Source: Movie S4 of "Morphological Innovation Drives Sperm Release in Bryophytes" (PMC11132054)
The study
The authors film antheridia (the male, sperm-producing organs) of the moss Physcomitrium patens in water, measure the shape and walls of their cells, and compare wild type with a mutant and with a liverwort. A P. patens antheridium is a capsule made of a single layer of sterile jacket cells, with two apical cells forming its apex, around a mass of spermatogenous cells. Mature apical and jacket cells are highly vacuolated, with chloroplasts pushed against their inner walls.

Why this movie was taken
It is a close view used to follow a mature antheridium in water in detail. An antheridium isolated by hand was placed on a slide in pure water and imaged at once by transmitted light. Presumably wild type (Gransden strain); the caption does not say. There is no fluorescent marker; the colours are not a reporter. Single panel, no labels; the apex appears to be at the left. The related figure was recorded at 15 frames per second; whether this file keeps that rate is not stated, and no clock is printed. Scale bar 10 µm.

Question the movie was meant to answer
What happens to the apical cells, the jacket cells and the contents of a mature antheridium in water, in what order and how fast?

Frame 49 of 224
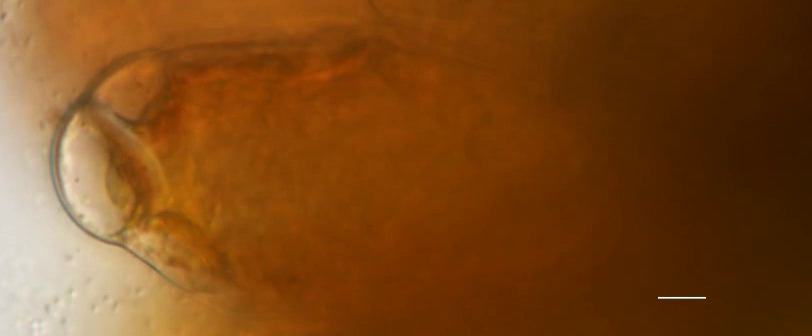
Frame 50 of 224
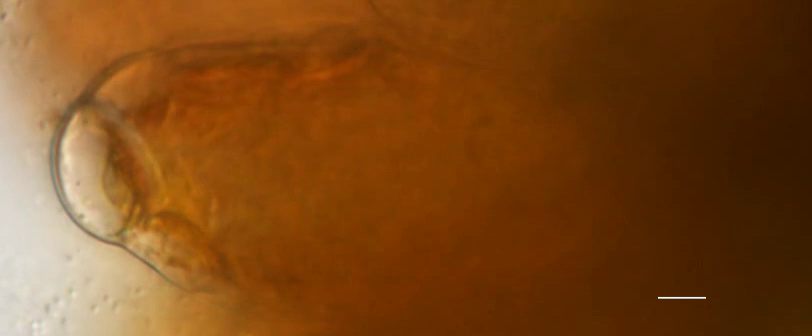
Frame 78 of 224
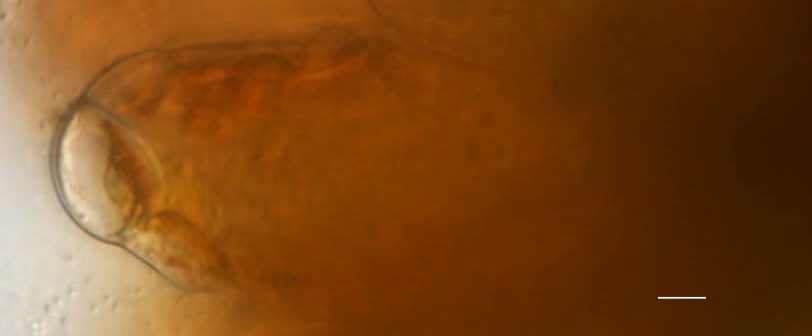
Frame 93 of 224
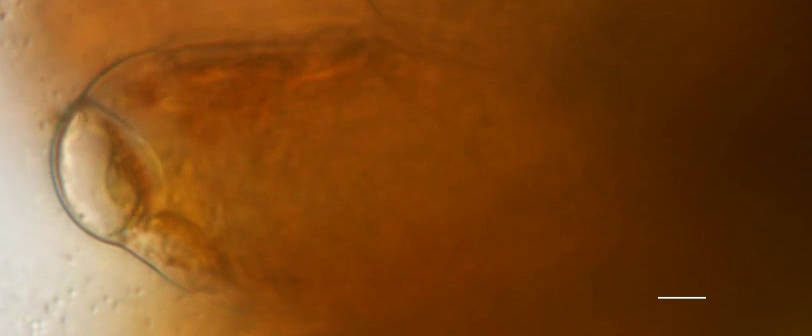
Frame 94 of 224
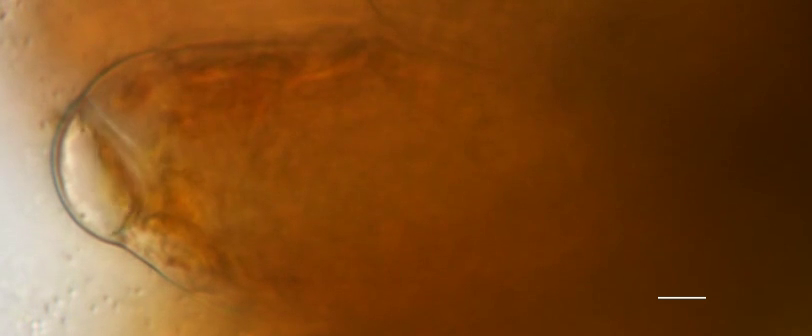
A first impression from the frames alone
Both tip cells lose turgor abruptly without any outward spill, as if they burst inward into the sperm chamber before the capsule opens. Seen: the smaller cell loses its sharp inner boundary between frames 49 and 50, and the larger cell collapses between frames 93 and 94. The outer wall stays continuous and nothing jets into the water either time. Known: a pressurised cell fails at its weakest wall. Inference: the inner walls are weaker than the outer ones, so cell bursting and capsule opening are separate steps. Inward release would add sap and remove the inner barrier while the outer lid still holds, allowing pressure to be applied to one last wall. The breach itself is not resolved.

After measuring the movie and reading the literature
Moss tip cells burst inward before sperm release
In one filmed moss sperm capsule, the two cells at the tip gave way one after the other toward the inside several seconds before the capsule opened, which is real but is exactly what the source paper already reports from this same recording.

The moss antheridium is closed by two turgid apical cells. The first reader said both lose turgor abruptly without outward spill, as though bursting into the sperm chamber before the capsule opens. The count behind this is two cells in one antheridium.

What cannot be tested comes first. No breach is seen, no dye follows the sap, and nothing marks wall or membrane. Wall rupture, sap entry and weaker inner walls therefore remain inference. The paper's wall-thickness data concern jacket cells, not apical cells.

What is seen holds. The smaller cell's sharp inner outline fails between frames 49 and 50 and the larger cell's between 93 and 94. Frame-to-frame change rises about tenfold or more in the relevant cell while water outside stays near background, and the same measure rises about fifteenfold outside when the capsule opens at frame 194. Debris is steady and no frames repeat. The larger cell's outer wall steps inward about 0.2 µm at frame 94, as expected for lost turgor, and the dome then swells past its starting line before rupture.

Several measurements narrow the claim. The smaller cell shows no clear outer-wall step. The larger cell does not empty when its boundary fails: its bright vacuolar area is unchanged across frame 94 and is half lost only 24 frames later. Neighbouring contents first move toward the apex and only afterwards inward, so recoil precedes any push. In Movie S1, which begins six frames before opening, the smaller tip cell seems to keep its vacuole through opening. Neither of the two other movies opened shows the two-step sequence.

The finding is not new. The source paper's abstract and section 2.2 state that the inner wall of one apical cell ruptures, then the other, that contents enter the cavity, that the apex swells, and that the outer wall breaks. Figure 2 appears to be this recording: its printed times of -9.53, -6.60, 0 and 0.07 s equal frames 50, 94, 193 and 194 at 15 frames per second. Figures 1, 3, S1 and S2 show related openings or sucrose treatment without labelling this step. Earlier P. patens papers describe a tip cell that bursts in water or on disturbance, without the inward-first order in the passages read.

Verdict: the observation is confirmed; inward bursting is the best explanation, and it is already the paper's own. What is left, slow drainage after abrupt failure, rests on one cell in one focal plane and may be ordinary shrinkage. Interest is low.

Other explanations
1. Membrane or protoplast failure without a wall breach, about 10%. For: the visible inner edge may be protoplast; the vacuole drains slowly; a dark line leaves the outer wall and moves inward after 94 (x=69 at frame 105 to 84 at 193). Against: neighbouring chamber contents move and the outer wall steps. Needs a wall marker; untested.
2. Invisible leak into outside water, about 4%. For: clear sap has little contrast. Against: no change outside beyond background; the dome later swells. Needs dye; untested.
3. Splice, focus jump or stage motion, about 1%. Against: changes are local, debris is still, and frame counts at 15 frames per second match the paper's printed times.

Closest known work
PMC11132054 (opened, source): same recording, event and interpretation. Left over: the 0.2 µm wall step and slow drainage, in 1 cell.
PMC5424408 (opened): P. patens cap cell contents degrade and the cell bursts on disturbance, releasing sperm; no inward-first step in passages read.
PMC8128824 (opened): swollen tip cell bursts in water; no sequence in passages read.
PMC7821132 (opened): tip cells and auxin before opening; no burst mechanics in passages read.

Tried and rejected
A radial wall tracker jumped to inner structures and was dropped for row-wise tracking, where row y=240 also failed. Image correlation of the S1 tip cell was confounded by recoil (0.43 at opening), so that cell was read by eye. Splice, drift and focus were rejected. Abrupt emptying of the larger cell was tested and not found. Five searches found no earlier inward-burst report; older moss literature is largely outside this collection.

